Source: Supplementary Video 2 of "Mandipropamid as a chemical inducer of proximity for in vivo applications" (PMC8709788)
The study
The authors test whether the agrochemical mandipropamid (Mandi) can act as a chemical inducer of proximity, a small molecule meant to bring two tagged proteins together, in cultured cells and zebrafish embryos.

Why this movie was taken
It is part of testing the system at different Mandi doses. A live COS-7 cell transiently expresses TOM20-mCherry-PYRMandi (receptor placed on the outer mitochondrial membrane; magenta) and eGFP-ABI (partner made as a cytosolic protein; green). Mandi is added to 10 nM at t = 0 s. Epifluorescence; panels left to right: eGFP (grey), mCherry (grey), merge with clock in seconds. Images are background-subtracted, flatfielded and smoothed by a two-frame running average. Scale bar 10 µm. The frame interval is not stated. In the last frame only the mCherry panel has an image; the other two are black and no clock shows.

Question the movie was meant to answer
Does the distribution of eGFP-ABI relative to the mCherry-marked mitochondria change after 10 nM Mandi, and if so, when and how much?

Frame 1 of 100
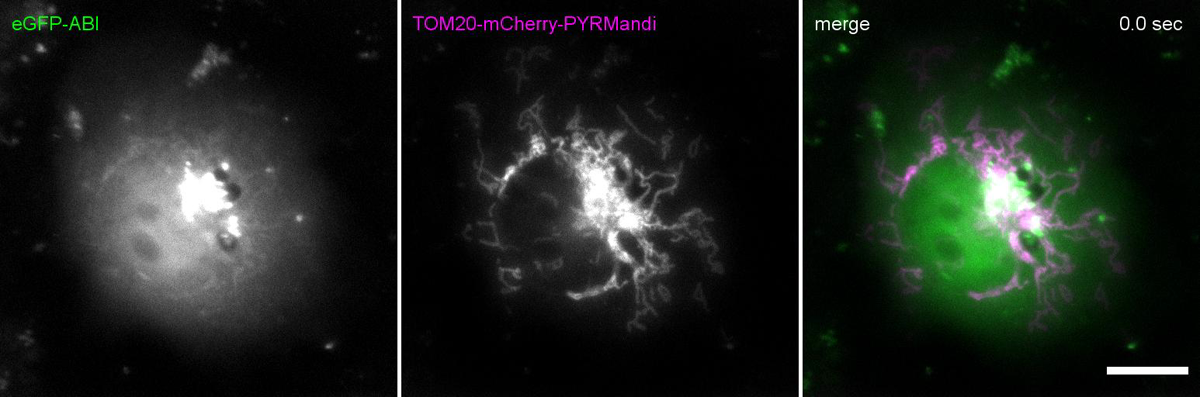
The cell carries the two halves of a plant hormone switch, still mostly apart. In plants, the abscisic acid receptor PYR closes a loop over its ligand, creating a surface that binds phosphatases such as ABI (PMC4333806). Here the receptor has been engineered to accept Mandi instead, and TOM20 anchors it in the outer mitochondrial membrane, facing the cytosol. Once Mandi crosses the plasma membrane and occupies the receptor, freely diffusing eGFP-ABI should be captured on mitochondria and the soluble pool should fall. At 10 nM, ligand supply and receptor occupancy will probably limit the pace.

At 0 s, TOM20-mCherry-PYRMandi marks a tubular network crowded beside the nucleus, with thin branches reaching outward. eGFP-ABI is largely diffuse, but it already traces a faint outline on some tubules, including those along the nuclear edge. Mandi may have begun to act before this first frame, or a little ABI may bind without it; weak mCherry bleed-through is also possible. eGFP-ABI also appears to fill the nucleus, where the darker ovals are probably nucleoli that exclude it, although epifluorescence adds signal from cytosol above and below.

The intense eGFP clump beside the nucleus overlaps the densest mitochondria but does not share their tubular shape, and dark, vacuole-like bodies adjoin it. Being present at the start, it is probably aggregated or lysosomal protein, or autofluorescence, so the thin peripheral mitochondria offer the cleaner test of recruitment.

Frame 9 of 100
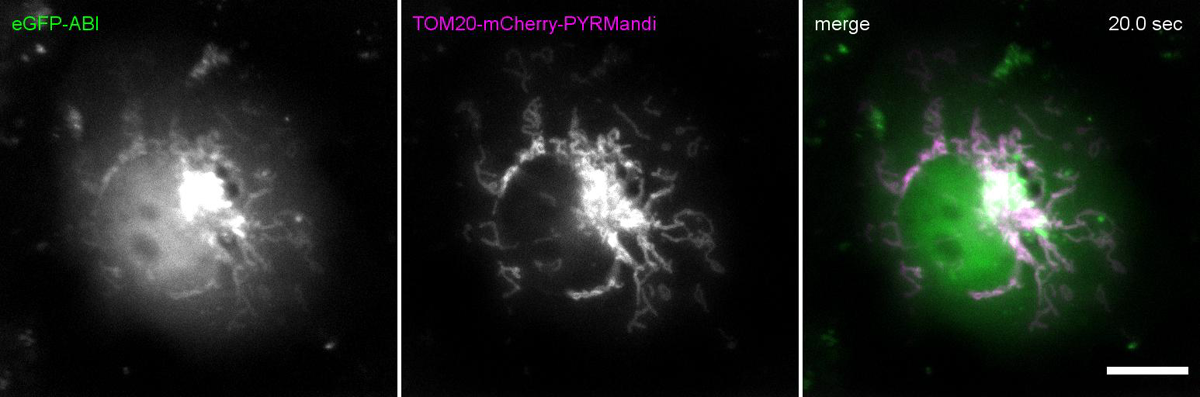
Mitochondria are now capturing eGFP-ABI, so Mandi has entered the cell and occupied enough receptors to create binding sites for it. The faint outlines present at 0 s strengthen from the very next frames, without a lag, and by 20 s eGFP-ABI carried per unit of TOM20-mCherry-PYRMandi signal has about doubled. It now outlines many tubules, including the arc along the nuclear edge and thin outward branches. The mCherry signal on them barely changes over the same time, so refocusing or constant bleed-through explains this gain poorly. Contrast builds gradually, as expected if ligand arrival and binding set the pace rather than diffusion of ABI, which would cross these distances within seconds.

Much eGFP-ABI remains soluble. The cytosol just outside the nucleus has lost roughly 15% of its signal, while the nucleus has lost only 2 to 3%, so its border now stands out. Probably the cytosolic pool is drawn down first, while nuclear eGFP-ABI, at roughly 60 kDa, must leave slowly: passive passage through nuclear pores becomes inefficient at about 40 to 60 kDa (PMC9437005). The saturated clump persists and cannot be used to judge recruitment.

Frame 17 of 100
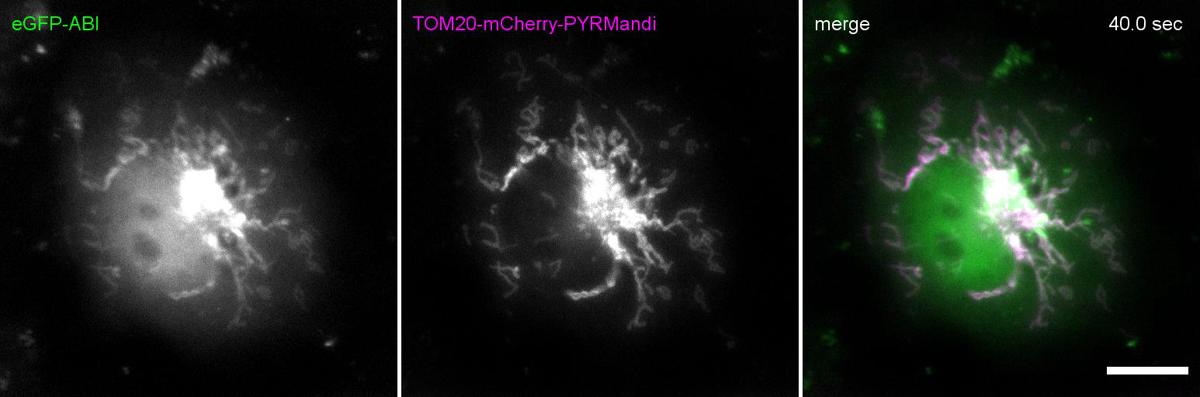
Mitochondria keep accumulating eGFP-ABI, consistent with Mandi still filling PYRMandi receptors. Between 20 and 40 s, tubules radiating from the perinuclear cluster, the arc along the nuclear edge and several thin peripheral branches stand out more clearly in eGFP. TOM20-mCherry-PYRMandi shows no matching overall gain, so more receptor or better focus is an unlikely explanation. The rise is gradual, without a sudden step or a plateau.

Mitochondria also rearrange: the tubule along the nuclear edge reshapes, and its curved outer extension becomes prominent in both channels. eGFP-ABI follows the new outline, which supports attachment to the organelle, although individual molecules may still unbind and rebind.

The nucleus remains the largest obvious unbound pool and looks little depleted, with its nucleoli now distinct. This fits slow export through nuclear pores, but unfilled receptors at this low dose could also leave ABI free, and these frames cannot separate the two.

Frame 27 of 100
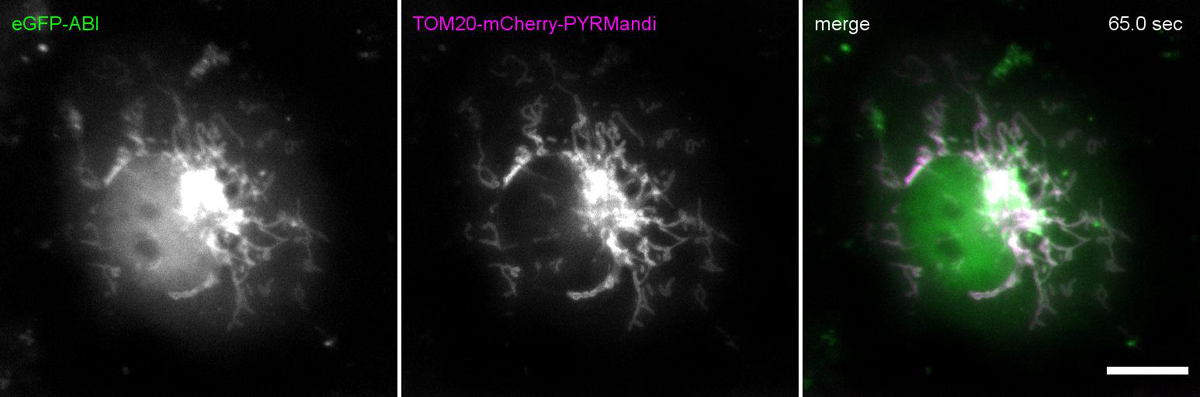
Recruitment slows but has not stopped: eGFP-ABI carried per unit of TOM20-mCherry-PYRMandi signal rises by about a further fifth from 40 to 65 s, against more than a third in the previous 20 s. The easily captured cytosolic ABI is being drawn down, to about two-thirds of its starting signal in the cytosol bordering the nucleus. The nucleus has dimmed by only about 8%, no more than bright bodies that lie off the mitochondria and should fade only by bleaching, so it shows no measurable loss to the mitochondria yet. Slow nuclear exit or receptor filling could each be slowing capture.

The network itself also changes. On the side away from the nucleus, curled tubules open into straighter, forked branches and a looser mesh, while the tubule along the nuclear edge develops a thin, beaded stretch toward the perinuclear cluster. Motors pulling along microtubules probably drive this, as kinesin-1 does when COS-7 mitochondria extend thin tubules (PMC7478960); whether the beads mark constriction or fission is not resolved. eGFP-ABI follows the new branches, as expected for a membrane-tethered partner. Without an untreated cell, this remodelling cannot be attributed to Mandi.

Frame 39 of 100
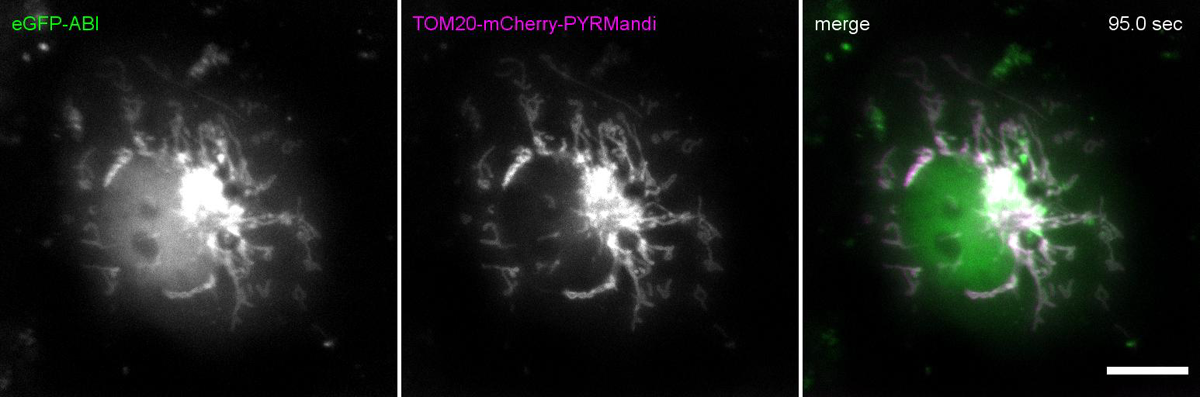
Recruitment is nearing its ceiling: from 65 to 95 s, eGFP-ABI per unit of receptor signal on the mitochondria rises by less than a tenth, and the nucleus keeps a large diffuse pool. Rapid capture of cytosolic ABI is probably mostly over, while slow nuclear exit or limited receptor occupancy at 10 nM keeps the rest unbound.

The mitochondria themselves keep remodelling. A looped tubule that met the outer end of the thick nuclear-edge mitochondrion pulls clear at about 85 s and shortens into a hooked piece with a compact, rounded end by 95 s. The beaded stretch on that organelle's other side also opens a gap, which makes fission more plausible, although sliding apart or leaving focus could look alike. Opposite the nucleus, the loose mesh gathers into a straighter radial branch, probably by transport along microtubules, and tubules skirt rounded, vacuole-like bodies. eGFP-ABI keeps following the larger rearranged branches, as expected if they remain its binding site.

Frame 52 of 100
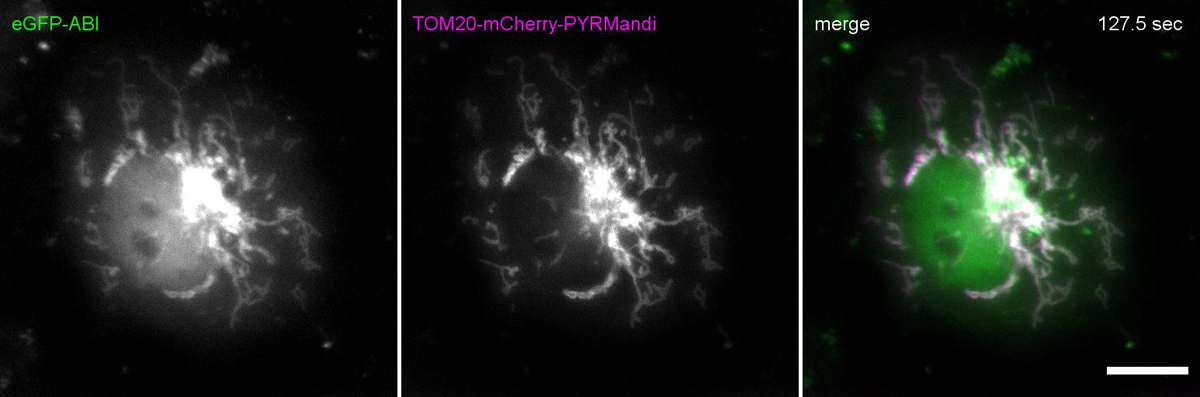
EGFP-ABI reaches its plateau on mitochondria: its level per unit of receptor signal gains only a few percent after 95 s and is flat from about 110 s, while the nucleus keeps a large diffuse pool. At two minutes this still fits slow nuclear export, limited receptor occupancy at 10 nM, or both. Because eGFP is also bleaching, a slow further capture could be hidden in the flat trace.

The mitochondrial network continues to reorganise. Outside the perinuclear cluster, a long thin tubule that had lain obliquely shortens and bends from about 110 s, and a branch from the cluster reaches up to it; by about 125 s the two form one continuous line. Motor-driven movement followed by fusion is plausible, but simple overlap would look the same. Opposite the nucleus, paired strands draw into a single wavy branch. The thick nuclear-edge mitochondrion stays separated from the cluster, making a brief focus loss a less likely cause of that gap.

eGFP-ABI appears along the newly extended branches too, so the recruited protein remains associated as its membrane is remodelled.

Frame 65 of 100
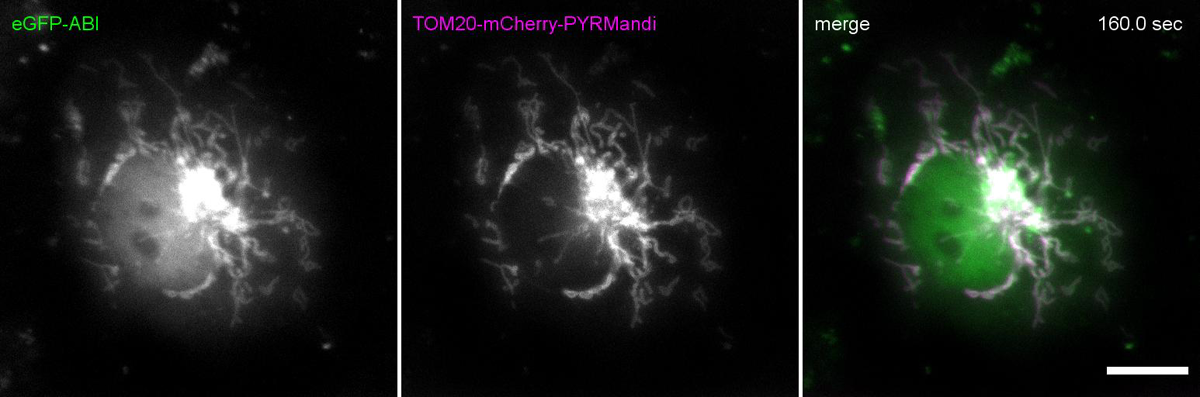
The mitochondrial network is reconnecting around the nucleus while eGFP-ABI recruitment holds. From about 137.5 s, thin tubule segments extend between the thick nuclear-edge mitochondrion and the perinuclear cluster. From about 150 s they form a nearly continuous arc, still present at 160 s, while the thick part stretches into a tapered tail along the nuclear edge. Motor-driven extension followed by fusion is plausible, but end-to-end contact would look the same. The gap that had opened here by 95 s was therefore temporary, which leaves fission followed by reunion, or a stretch leaving and re-entering focus, both possible.

From about 145 s, the cluster also shows longer tubules across the nuclear area, which must lie above or below the nucleus; outgrowth along microtubules or a small focus change could reveal them.

eGFP-ABI marks the new arc, as expected for a partner bound to the membrane. The nucleus still holds a large unbound pool with no loss beyond what bleaching can explain, so recruitment remains incomplete.

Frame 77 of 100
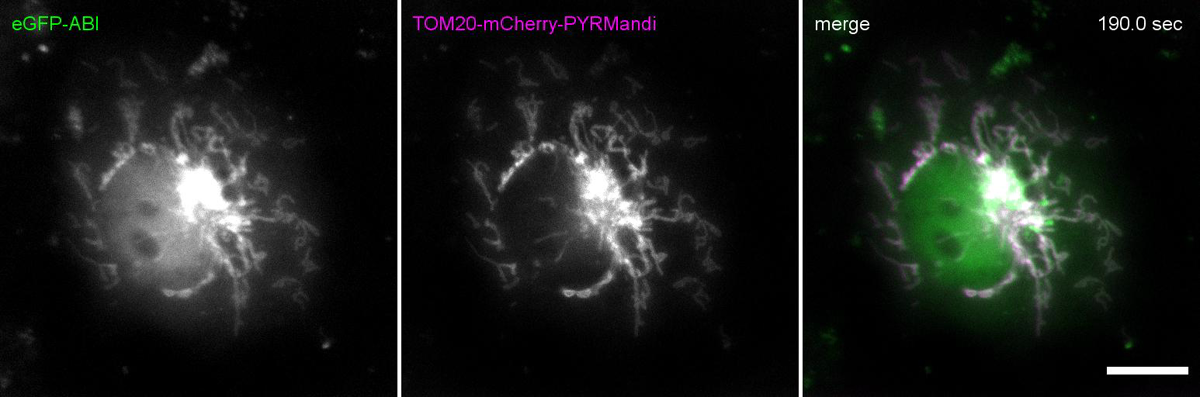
The nuclear-edge mitochondria form only short-lived connections: the arc that looked nearly continuous at 160 s breaks up by about 175 s. Its middle piece curls into a short, thick segment, while the neighbouring thick mitochondrion draws in its thin tail. By 190 s these two lie end to end again as a beaded chain, still with a gap toward the perinuclear cluster. Contact without lasting fusion, or fusion followed by fission, could both explain this. The long outward tubule that had met a branch of the cluster at about 125 s parts from it at about 175 s, so that link lasted about 50 s.

The thin tubules across the nuclear area persist for this half minute, so they are probably real mitochondria above or below the nucleus rather than a passing focus change.

eGFP-ABI stays on the rearranged pieces at a level that no longer changes relative to the receptor. The nuclear pool remains large: it has dimmed by about a fifth since the start, but bright bodies off the mitochondria have faded by a similar amount, so photobleaching can account for most or all of it.

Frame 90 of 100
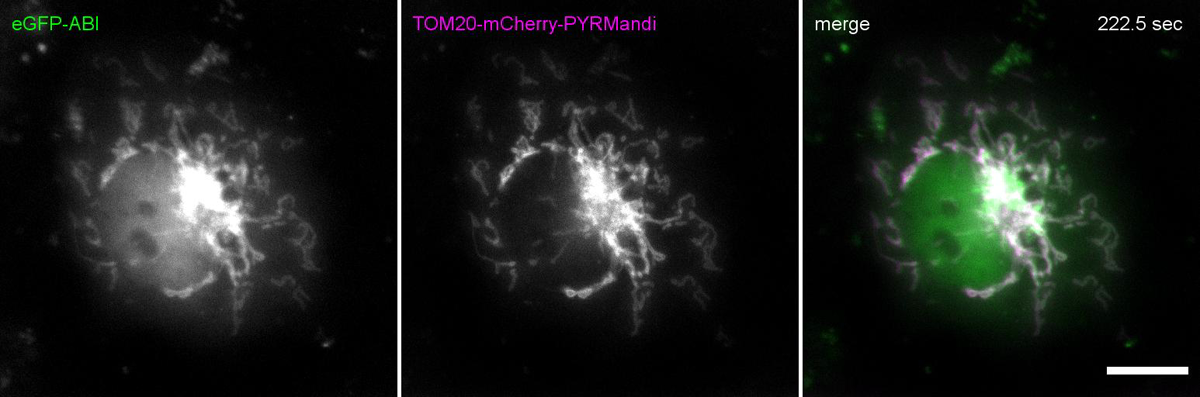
EGFP-ABI stays on the mitochondria with no further net recruitment from 190 to 222.5 s, and the nucleus still holds a large diffuse pool. The recruited state therefore lasts more than three minutes while its membrane keeps moving, but persistence alone cannot show how long each molecule stays bound. The nucleus keeps dimming slowly, at about the pace of bright bodies off the mitochondria, so bleaching rather than export is the simplest cause.

On the side away from the nucleus, kinked peripheral strands reshape from about 197.5 s into one smooth curved tubule with a hooked end pointing inward, and keep that form to 222.5 s. Motor pulling followed by docking is plausible, though joining of neighbouring tubules could look similar. eGFP-ABI outlines this tubule too.

Along the nuclear edge, the chain is clearly interrupted at about 205 to 210 s; then its middle piece flattens and by 215 to 220 s nearly spans from the thick mitochondrion to the perinuclear cluster again. This repeated making and breaking of the arc supports transient contacts, although cycles of fusion and fission remain possible.

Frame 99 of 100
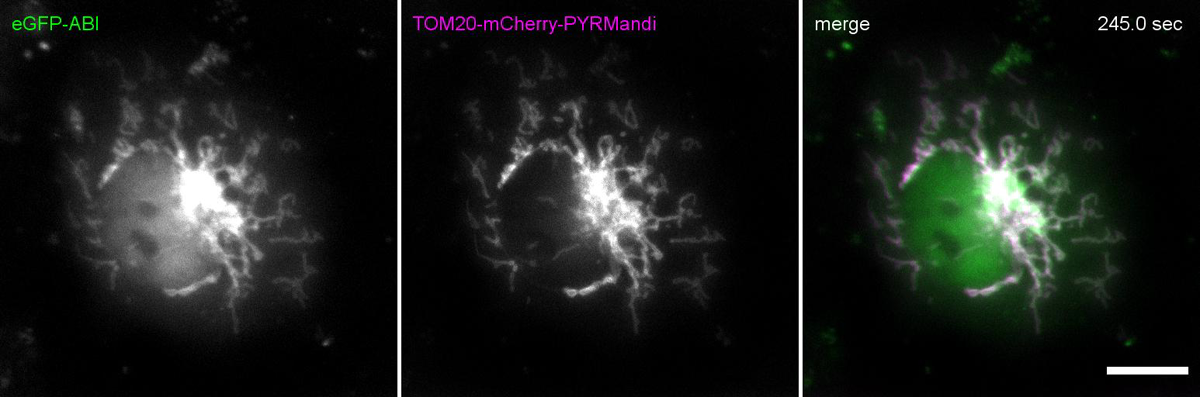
EGFP-ABI stays captured on mitochondria to 245 s, the last time both channels can be compared, with no further net gain and a large unbound nuclear pool. At this low dose, the movie therefore shows recruitment building over tens of seconds, levelling off by about 110 s, then a persistent but partial redistribution. Whether receptor filling, nuclear export or the ratio of ABI to receptor sets that limit remains open.

The organelle keeps remodelling. Away from the nucleus, the hooked end of the peripheral tubule shoots inward from about 225 to 232.5 s as a thin, straight process, covering roughly 4 µm at about 0.5 µm/s toward the perinuclear cluster. It then partly retracts and stays straight to 245 s, while the mitochondrion it came from parts from its outer neighbour. The speed and straightness suggest a motor pulling along a microtubule, probably dynein if microtubule minus ends lie near the nucleus. The nuclear-edge arc reopens at about 225 s, closes almost completely by 235 to 240 s and stays a beaded, nearly continuous chain at 245 s, so lasting fusion is still unproven. At the edge of the perinuclear cluster, two neighbouring strands draw into one thicker branch by about 235 s. By 245 s, short tubules appear to bridge beside a vacuole-like body; contact or overlap could look the same. eGFP-ABI follows the new straight tubule and the larger branches, as expected if it remains tied to their membrane.

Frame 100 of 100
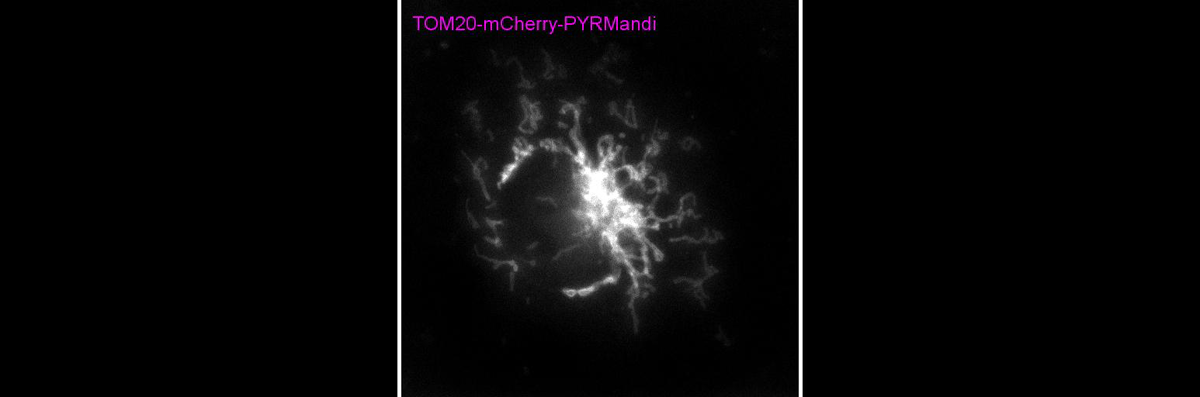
The mitochondrial network keeps its overall layout after 245 s and is still moving. TOM20-mCherry-PYRMandi still marks the dense perinuclear cluster, its radiating branches, the beaded pieces along the nuclear edge and the thin tubules across the nuclear area, so the receptor stays on the organelle and the network remains intact. Close to the vacuole-like bodies beside the cluster, a short mitochondrion now shows a ring shape around a small dark space; wrapping around a body or simple curling could both give this. The eGFP and merge panels hold no image here, so their darkness says nothing about ABI leaving the mitochondria or the nucleus; 245 s remains the last evidence for where ABI is.

The answer therefore rests on the earlier frames: after Mandi addition, eGFP-ABI gathers on mitochondria over tens of seconds and stays there for about four minutes, while a large nuclear pool remains unbound. In this single cell, without an untreated or 100 nM cell alongside, the movie supports Mandi-driven recruitment but cannot give its dose dependence, its reversibility or the fraction bound.

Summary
Mandi should cross the plasma membrane and occupy PYRMandi, which TOM20 anchors on the mitochondrial surface, creating a binding site for diffusing eGFP-ABI. At 0 s eGFP-ABI filled cytosol and nucleus and only faintly outlined some tubules. From the next frames it built up without a lag: eGFP carried per unit of receptor signal was about a quarter of its final level at 0 s, about half at 20 s, three-quarters at 40 s and nine-tenths at 65 s, and was flat from about 110 s to 245 s, the last view of ABI. The rise follows a single smooth curve with a time constant near 38 s, while mCherry on the same tubules stayed nearly constant. Cytosol bordering the nucleus fell by about a third by 65 s, the nucleus by only about 8%. The gradual rise fits ligand entry and receptor filling setting the pace, since ABI itself should diffuse across the cell within seconds. Meanwhile the mitochondria kept extending, retracting, and making and breaking contacts, and eGFP-ABI followed the larger rearranged branches, as expected for a membrane-tethered partner. The final frame, with mCherry alone, shows the network still intact.

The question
Largely answered for this cell. eGFP-ABI does shift onto mitochondria: compare 0 s (frame 1) with 20 s (frame 9) and 65 s (frame 27). The rise is under way from the first frames, does about two-thirds of its course by 40 s and nearly all by 95 s, and persists at 127.5 and 222.5 s (frames 52 and 90). Refocusing or constant bleed-through is an unlikely cause. How much of the ABI moved is still unanswered: outside the saturated perinuclear clump, mitochondrial eGFP relative to receptor rose about fourfold, but the bound fraction cannot be read from this, and bleaching of about a fifth could hide slow further capture. The faint outline at 0 s may mean Mandi acted before the first frame, Mandi-free binding, or weak bleed-through. In the authors' 100 nM cell (Video 1) outlines are absent for the first 4 s, then strengthen through 58 s; one cell per dose cannot show a dose effect, and with no vehicle control here, dependence on Mandi is not proved.

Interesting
First, nuclear eGFP-ABI lags far behind cytosolic ABI. The nucleus dims by about a quarter over the movie, much as bright bodies off the mitochondria do, so bleaching could explain all of it and no export is demonstrated. Slow passage through nuclear pores could hold ABI back (pores hinder proteins of about 40 to 60 kDa, PMC9437005), or receptors could be too few or too poorly occupied. The lag is clear, the cause uncertain. Adding an export signal to ABI, photobleaching the nucleus, or raising Mandi mid-movie would separate these.

Second, mitochondria along the nuclear edge repeatedly form a nearly continuous arc (about 150 to 165, 215 to 220 and 235 to 245 s) with breaks between, and a peripheral tubule shoots about 4 µm inward at about 0.5 µm/s near 230 s. The arc could reflect transient contact or cycles of fusion and fission. I am confident of the movements, not of fusion. Photoactivating a matrix marker in one piece would show whether contents mix; Drp1 inhibition would test fission.

Third, a bright eGFP clump lies beside vacuole-like bodies before recruitment, amid crowded mitochondria. The cell in Video 1 also has bright perinuclear granules before recruitment, so this is not unique to one cell. Expression stress, with aggregated or lysosomal protein, is possible, as is autofluorescence; my confidence is low. Lysosome staining, untransfected cells and lower expression would test this.

